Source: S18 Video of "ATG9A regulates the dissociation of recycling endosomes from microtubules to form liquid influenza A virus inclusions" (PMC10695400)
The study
The authors use human A549 lung epithelial cells infected with influenza A virus (PR8 strain) to study viral inclusions, cytosolic condensates that contain the viral ribonucleoproteins (vRNPs), and to test what the host protein ATG9A does to them.

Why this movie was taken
It is one of a set comparing control and ATG9A siRNA, with DMSO or nocodazole. Here cells had ATG9A siRNA for 48 h, then infection (MOI 10) with PR8 virus whose PA protein, a vRNP subunit, is fused to mNeonGreen (shown in magenta; marks vRNPs and viral inclusions). SiR-Tubulin (green) is the live microtubule dye. At 8 h postinfection, 10 μg/mL nocodazole, which disassembles microtubules, was added for 2 h; imaging was at 10 h. Single panel, spinning disk confocal. The box marks a region with viral inclusions/PA-mNeonGreen. The clock runs 00:00 to 01:59 (apparently min:s) over 120 frames, about 1 s per frame; the caption says 2 min at 2 s/frame. Scale bar 10 μm.

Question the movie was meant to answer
What do the PA-mNeonGreen structures look like, where are they, and how do they move, in ATG9A-depleted cells treated with nocodazole?

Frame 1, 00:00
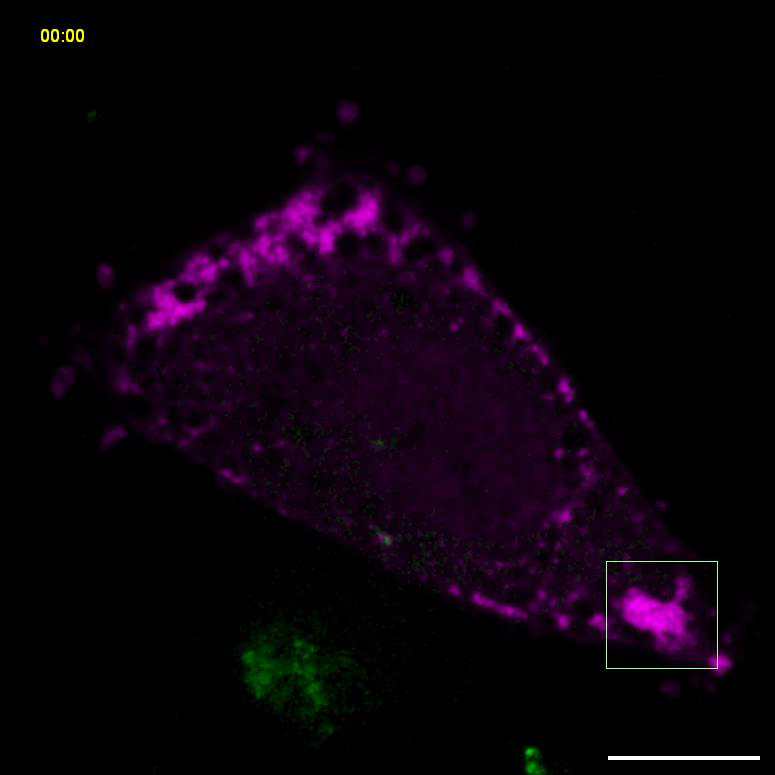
Late in infection, this A549 cell has gathered its viral genomes in the cytoplasm, mostly against its edges. Influenza copies its eight RNA segments in the nucleus, each packaged with nucleoprotein and a polymerase containing PA. Exported vRNPs are known to bind Rab11 on modified recycling membranes and to concentrate near ER exit sites as liquid-like inclusions, where the segments are thought to meet before budding at the plasma membrane. Microtubules normally carry and disperse this material; in earlier work nocodazole alone left inclusions fewer and close to the plasma membrane [PMC6456594], so the marginal position need not reflect ATG9A. ATG9A is a membrane protein that cycles on vesicles between the Golgi and endosomes [PMC5891424].

PA-mNeonGreen marks an irregular, partly joined band beneath one cell margin, a compact mass in the opposite tip (boxed) and small puncta along the cortex between. Faint PA-positive spots also lie just outside the apex, corner and tip, probably in thin protrusions. The smooth, dim central area is probably the nucleus, consistent with most concentrated PA being cytoplasmic by 10 h. Rounded gaps in the band are probably vacuoles or other organelles that exclude vRNPs. SiR-Tubulin shows no filaments in this cell, as expected after nocodazole, though weak dye uptake could contribute. One frame cannot show mobility, nor separate the effect of ATG9A loss from that of nocodazole.

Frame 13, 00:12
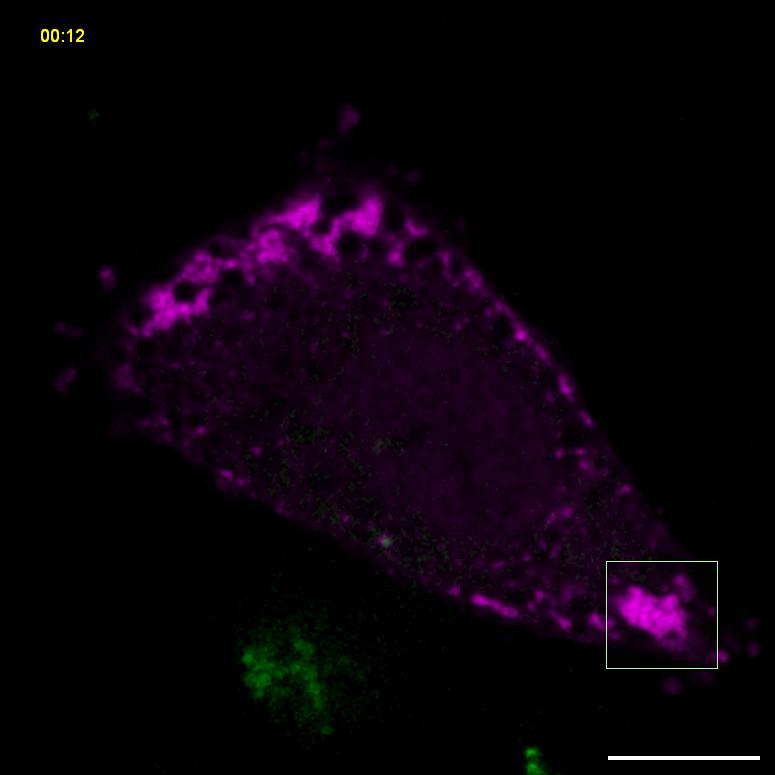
The inclusions are reshaping in place rather than travelling, so the vRNP-rich material stays soft or loosely held even though its long-range transport appears to be stalled. Over these seconds, PA-mNeonGreen shifts among neighbouring lobes of the band: a broad region near its upper end resolves into two lobes joined by a thinner bridge, while the band as a whole keeps its place under the margin. Its larger vacuole-like gaps persist, suggesting that vRNPs are moving around stable organelles. The mass in the opposite tip keeps its size and place while its side arm thins to a nearly separate spot.

Small cortical puncta change shape and brightness but make no clear directed runs, as expected without microtubule tracks. Diffusion, jostling by the cytoskeleton or organelles and exchange between touching vRNP-coated membranes could all contribute. A spot just beyond the tip loses about two-fifths of its signal, far more than bleaching explains, and shifts slightly toward the cell, probably as a thin protrusion bends or leaves the confocal plane. Remodelling alone does not distinguish a liquid condensate from clustered vesicles.

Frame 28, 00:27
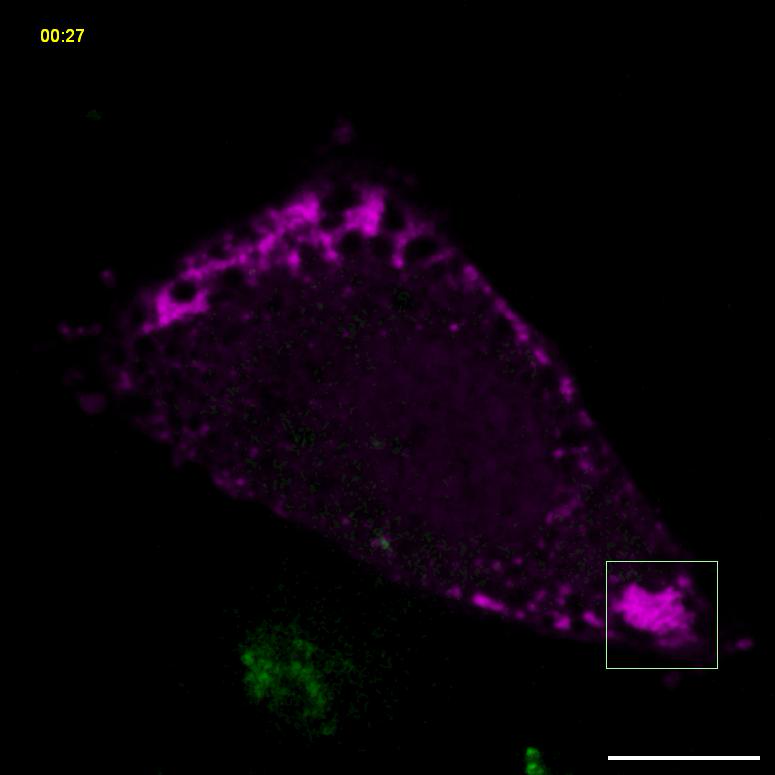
The vRNP-rich material keeps redistributing locally within the cortical band, without either large accumulation leaving its end of the cell. In the middle of the band, separate PA-mNeonGreen clumps spread and join over several seconds, and by 00:27 they form a narrower, lacy strand linking the lower mass to the upper lobes. The lower mass stays moulded around the same vacuole-like gap while its outer end tapers and then shortens. Stable organelles therefore seem to act as obstacles around which a deformable material rearranges.

The boxed mass also remains in place and becomes slightly broader, its small internal gap closing or leaving focus. Along the opposite margin, some cortical puncta merge into a more continuous line, while a streak near the boxed tip becomes shorter and denser.

This probably reflects contact and exchange between vRNP-coated membranes. What drives it is unclear: in earlier work nocodazole sharply reduced inclusion fusion and fission, while disrupting actin with latrunculin left both unchanged [PMC6456594], so organelle motion and diffusion are candidates at least as good as actin. The linked strands look more like a loose network than rounded, relaxing droplets, but shape alone cannot establish its material state or ATG9A's contribution.

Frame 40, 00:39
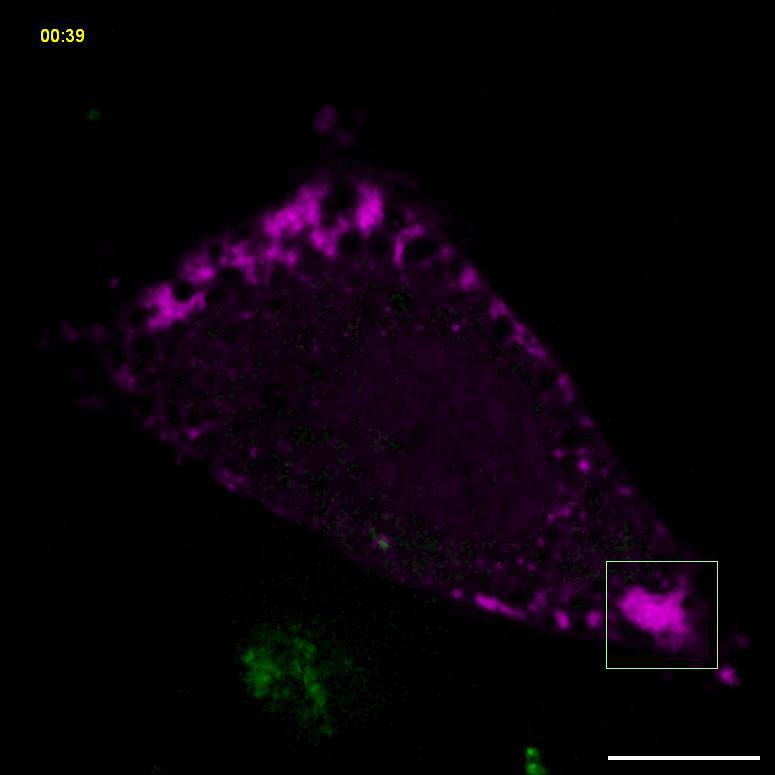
The vRNP-rich material is breaking contacts as readily as it made them, so the links between inclusions look transient, while the main accumulations stay put. The lacy strand seen at 00:27 first thickens in its middle, then gathers into separate clumps by 00:39, with only thin or dim PA-mNeonGreen between them and the lower mass. Nearby, the left upper lobe fills out as the right one narrows, still separated by the same dark organelle. The lower mass now only partly encloses its vacuole-like gap, and the line along the opposite margin breaks back into short segments and puncta.

The boxed mass holds its position but changes outline. Just beyond that tip a spot brightens within a few seconds while a neighbouring one dims, perhaps in thin protrusions moving through focus.

Reversible joining and splitting without rounding up fits weakly tethered vRNP-coated membranes, perhaps jostled by nearby organelles, but a deformable condensate pulled by its surroundings could look similar.

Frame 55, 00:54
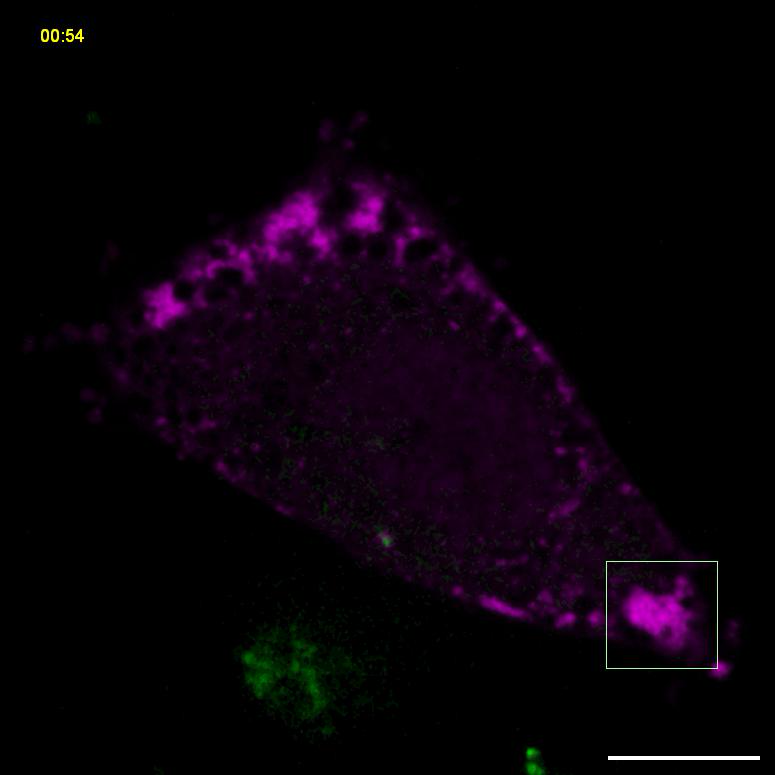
The vRNP-rich material has gone through another cycle of separating and rejoining while its main accumulations stay anchored, which supports reversible contacts rather than steady coarsening into larger inclusions. In the middle of the band, a separate PA-mNeonGreen clump stands out around 00:46, then spreads into a strand by 00:52 and a thin mesh around dark organelles by 00:54. The lower mass loses the arm beneath its vacuole-like gap in the first several seconds and stays compact. Segments along the opposite margin line up again into a thin, beaded line.

The boxed mass changes only at its edges. The bright spot beyond that tip creeps toward the cell, covering under a micrometre in 15 s. This is far slower than typical microtubule motor runs and probably reflects a retracting or bending protrusion, so the earlier spot changes need not be focus alone.

Vesicle tethering and a soft condensate draped over organelles both remain possible.

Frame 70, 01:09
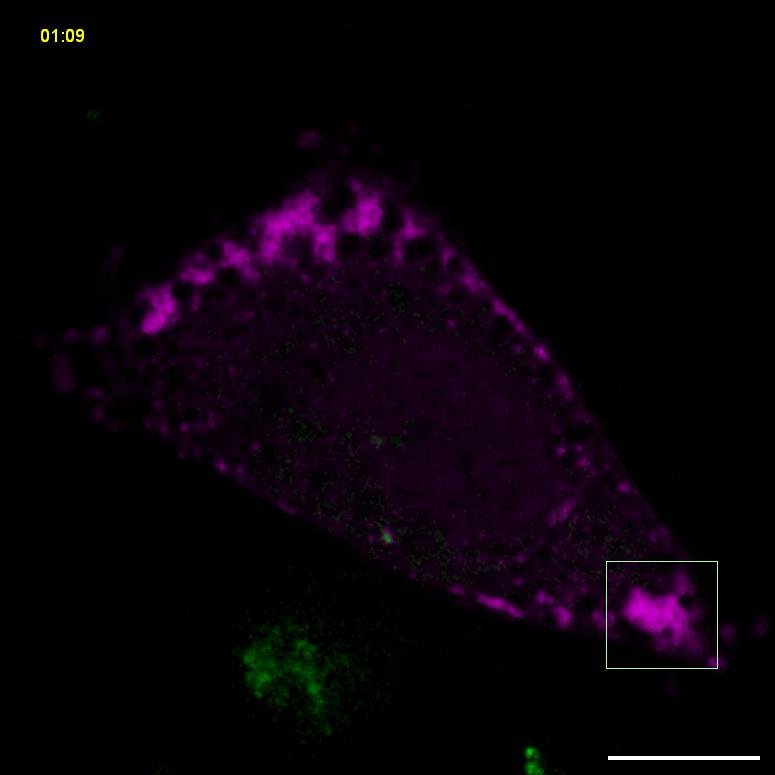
The vRNP-rich material repeats its join-and-split cycle without any net growth, so contacts between inclusions seem to last only seconds to about ten seconds. The mesh in the middle of the band fills in, and by 01:02 PA-mNeonGreen forms an almost continuous strand from the left upper lobe toward the lower mass. By 01:09 it has broken into clumps again. The left upper lobe spreads into an arch over a dark organelle, then its inner leg partly separates, while the right lobe stays distinct. The lower mass stretches from a compact block into an oblique, lobed shape and shifts about half a micrometre toward the nearby cell corner.

Outside that corner, an elongated PA-positive patch appears at about 00:59, some 2 µm from the dense cytoplasm, and persists. It is probably part of a thin lobe or protrusion that is spreading or coming into focus. Little changes in the boxed mass, which may be more crowded or better anchored. The spot beyond that tip dims from about 01:01 but survives, drawn in against the tip by 01:09.

Continued deformation without rounding favours loosely tethered vRNP-coated membranes, though active jostling could also keep a fluid condensate irregular.

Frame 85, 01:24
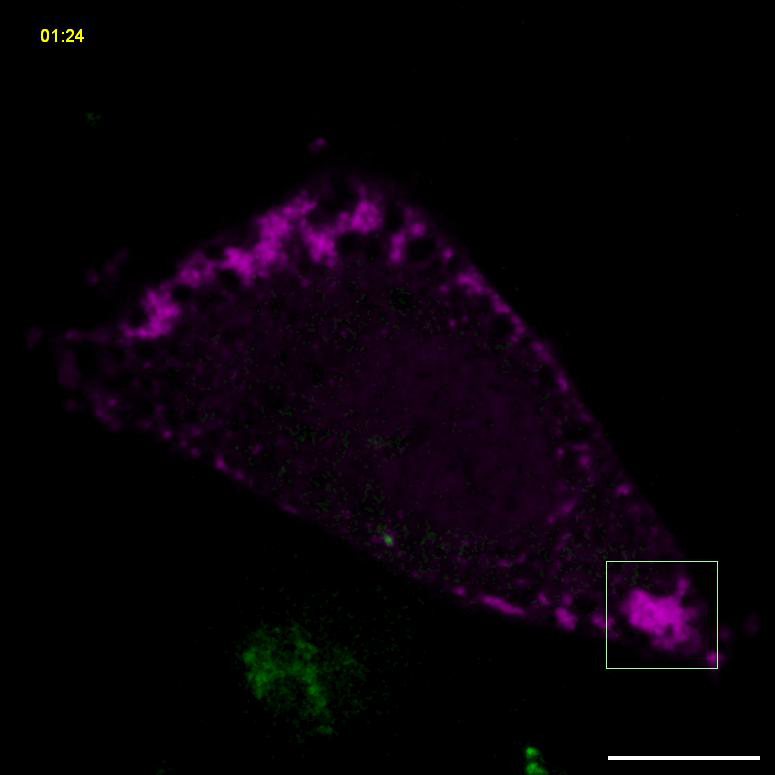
The vRNP-rich material is now exchanging partners within the band, which suggests that its contacts are not fixed and that neighbouring inclusions can share material. The inner leg of the left upper lobe, still joined to that lobe at 01:09, links to the right lobe from about 01:16 and by 01:24 forms a clump bridging toward it. Meanwhile the left lobe loses breadth at its top, and the mid-band clumps connect to its base, first as a loose strand and then as a thick, dense ridge. PA-mNeonGreen is probably being redistributed between these sites, although movement through focus could contribute.

The lower mass creeps another half micrometre toward the nearby cell corner and extends a short new arm that way, curving around a second vacuole-like gap on its outer side. Beyond it, a row of PA-positive spots and dim cytoplasm begins to close the space to the patch outside the corner, so the cell edge there is spreading or rising into focus. The boxed mass changes little.

Partner switching over about ten seconds fits weak tethering between vRNP-coated membranes, but a soft condensate could also bridge and part this way. Inclusions move locally but none travels far, as expected without microtubules.

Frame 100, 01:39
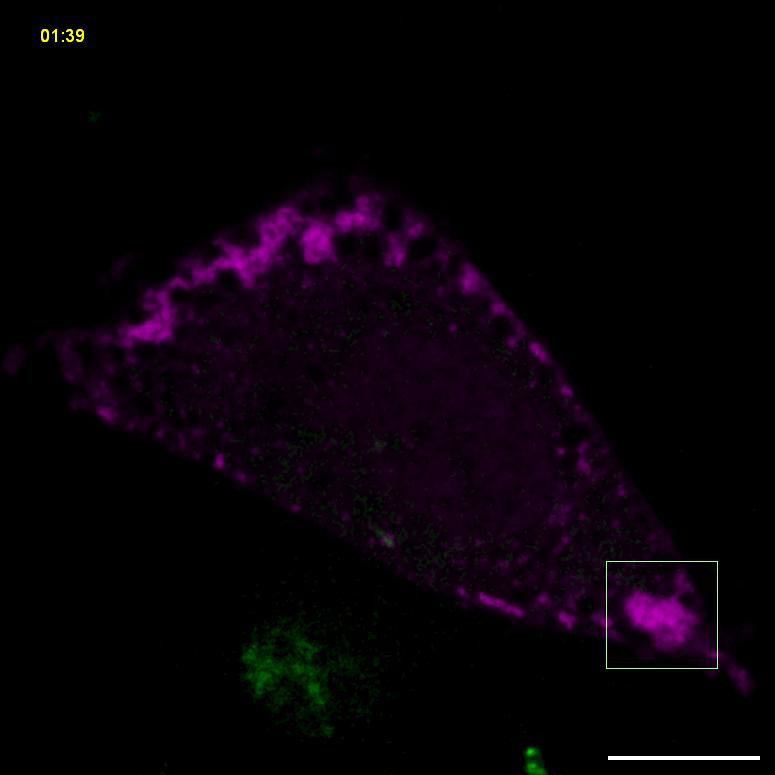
The vRNP-rich inclusions are relinking along the cortical band while one piece splits off and compacts, so joining and separation happen side by side. The clump that bridged the upper lobes loses its link to the left lobe by about 01:26, then becomes denser and rounder beside it. Meanwhile, PA-mNeonGreen in the middle of the band thins into a strand that reaches the lower mass around 01:34, making a nearly continuous path to the left lobe by 01:39. This again looks like local contact and exchange around organelles. The rounder clump leaves room for liquid-like relaxation, but its neighbours stay irregular.

The cell corner beside the lower mass fills out: a lacy, vRNP-containing lobe joins the cell body, its PA-positive area growing by roughly half, and a further piece appears beyond it from 01:36. The lower mass edges another half micrometre toward it, so a spreading edge may be drawing or making room for the material, although a tilt of the thin edge into focus could look similar.

The boxed mass stays in place as its lower lobe fills in. Just beyond its tip, a faint streak at 01:36 becomes an elongated signal extending about 3 µm outward by 01:39. A thin protrusion containing vRNPs has probably swung into focus; outward movement of material along it, perhaps actin-driven, is also possible.

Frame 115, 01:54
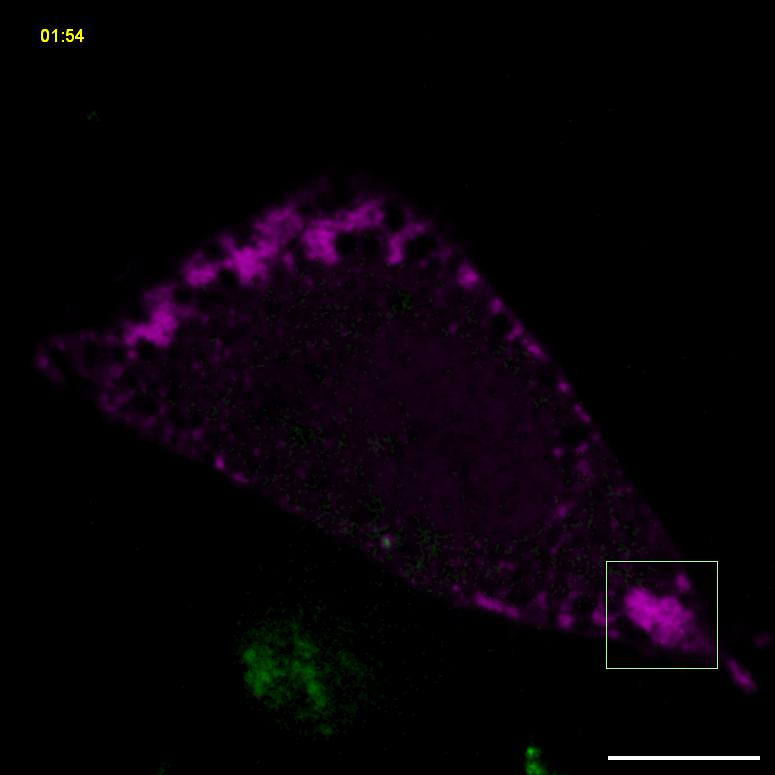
The strand that linked the accumulations at 01:39 fails within about five seconds, so contacts between vRNP-rich inclusions remain short-lived even after spanning much of the band. PA-mNeonGreen thins beside the lower mass by 01:44 and gathers into two mid-band clumps, probably as tethered membranes detach and draw together. The lower mass, cut off from the strand, stays put.

The rounder clump near the upper lobes turns irregular and joins the right lobe above a dark organelle, which argues against simple liquid-like relaxation, although organelles could still be deforming a fluid condensate.

The corner lobe beyond the lower mass stops spreading and draws back: its PA-positive area falls by about a quarter and its hooked outer end retracts about 2 µm, carrying its vRNP signal with it, probably through contraction and membrane tension at the cell edge. Beyond the boxed mass, the elongated signal reaches about half a micrometre farther by 01:42, then withdraws by a similar amount and loses its visible link to the tip. This fits a moving protrusion better than sustained outward transport. The boxed mass remains anchored.

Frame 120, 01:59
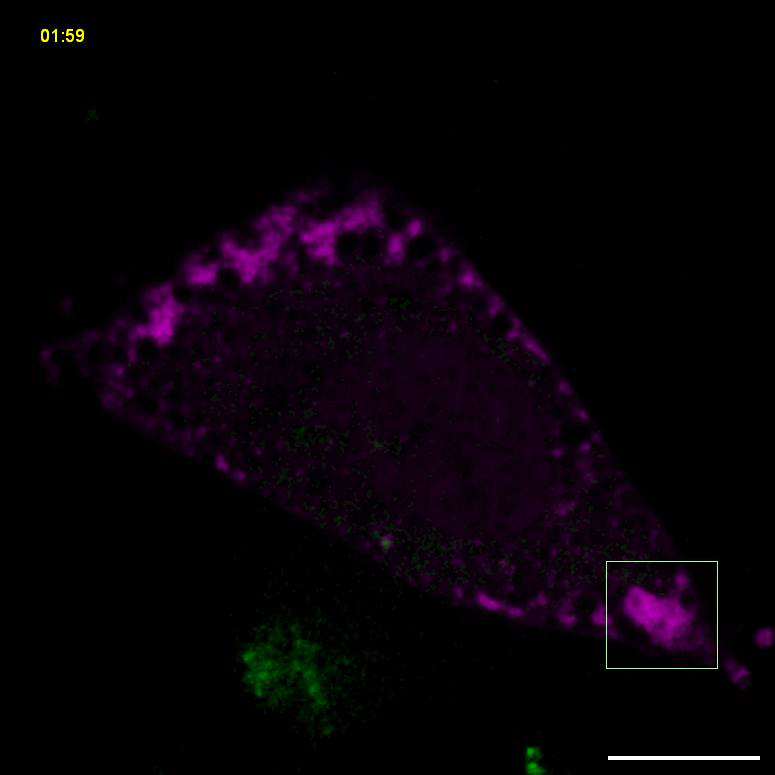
The vRNP-rich material ends the movie as it began, reshaping within seconds at the same two ends of the cell. The lower mass of the band turns from an oblique block into a narrower, upright one within about two seconds and shortens its arm toward the cell corner, still curving around vacuole-like gaps. It moves back by about half a micrometre as the corner lobe keeps shrinking, so the mass and the cell edge beside it shift together. Beside the right upper lobe, a short PA-mNeonGreen strand between dark organelles parts into two spots, while the bridge made by the rounder clump holds.

Beyond the boxed tip, the elongated signal shortens by a further 0.6 µm or so as a neighbouring spot brightens and rounds up, probably as thin protrusions retract and shift through focus. The boxed mass barely changes.

Over two minutes, inclusions deform and exchange contacts without sustained long-range transport or clear coarsening, consistent with loosely tethered vRNP-coated membranes, though a soft condensate is not excluded. ATG9A's part can be judged only against control-siRNA cells with nocodazole.

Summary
Influenza exports vRNPs from the nucleus onto Rab11-linked membranes. Microtubules are known to carry and disperse this material before the genome segments reach the plasma membrane. In this ATG9A-depleted, nocodazole-treated cell, the vRNP-rich material keeps changing shape but travels little. PA-mNeonGreen stays concentrated in a lobed band beneath one margin and a compact mass in the opposite tip, with small puncta along the cortex between them.

Within the band, inclusions join into a lacy strand by 00:27, separate into clumps by 00:39, mesh again by 00:54 and break up by 01:09. A nearly continuous strand forms by 01:39 and parts by about 01:44. Vacuole-like organelles keep excluding vRNPs while the material rearranges around them. A rounder clump near 01:39 becomes irregular again as it joins a neighbour. The corner beside the lower mass fills out from about 00:59 to 01:39 and then shrinks; the lower mass slides about 1.5 µm toward it and partly returns. The boxed mass changes mainly at its edges. Overall PA signal falls by about 30%, nuclear and cytoplasmic alike, as bleaching would produce. Local contact and exchange therefore continue without sustained long-range transport. Their drive is uncertain: in earlier work latrunculin did not change inclusion fusion or fission, while nocodazole sharply reduced both [PMC6456594].

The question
The movie answers the descriptive question fairly clearly for one cell, but only partly for the role of ATG9A. The PA-mNeonGreen structures are large, irregular, partly linked inclusions at two ends of the cell, plus small cortical puncta. They deform, join and split within seconds but stay in the same regions: 00:27, 01:02 and 01:39 show the band relinking, while 00:00 and 01:59 show the persistent accumulations. No microtubule filaments are visible, although poor dye uptake could contribute. In the paired control-siRNA movie with nocodazole, filaments are also absent and PA also gathers near margins and tips, but as separate, smoother, compact inclusions, the largest several times smaller than the joined band here. With DMSO, microtubules are dense and PA lies throughout the cytoplasm, as discrete puncta in the control and as crowded, often curved or ring-like structures after ATG9A siRNA. Position at the edge is therefore shared with nocodazole alone, while the joined, irregular form may depend on ATG9A loss. With one cell per condition this is a lead, and shape alone cannot separate a soft condensate from tethered vesicles.

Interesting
1. The band remodels continually while the boxed mass largely holds its shape: outlines 80 s apart overlap by about 70% in the boxed mass but 50 to 60% in the band. The mass may be more crowded, more tightly tethered or confined by the narrow tip. The difference is clear here, its cause uncertain. Photobleaching recovery at both sites, with electron microscopy of the same cell, would test this.

2. Vacuole-like organelles shape the inclusions and may serve as scaffolds or passive obstacles. Exclusion of PA is clear, the organelles' identity unknown. Markers for endosomes, lysosomes, lipid droplets and ER, imaged in three dimensions, would identify them and show whether vRNPs contact their membranes.

3. PA-mNeonGreen appears beyond the cell apex, corner and tip from the first frame, including an elongated signal from about 01:36. vRNPs may enter thin, actin-based protrusions and perhaps reach budding sites or neighbouring cells. In other work on A549 cells, vRNPs and Rab11a were seen together in actin-rich tubes between cells [PMC8443049]. I am moderately confident these are protrusions, since cell fragments are possible, and unsure that they have a role. Membrane and actin dyes, faster volume imaging and brief actin inhibition would test this.

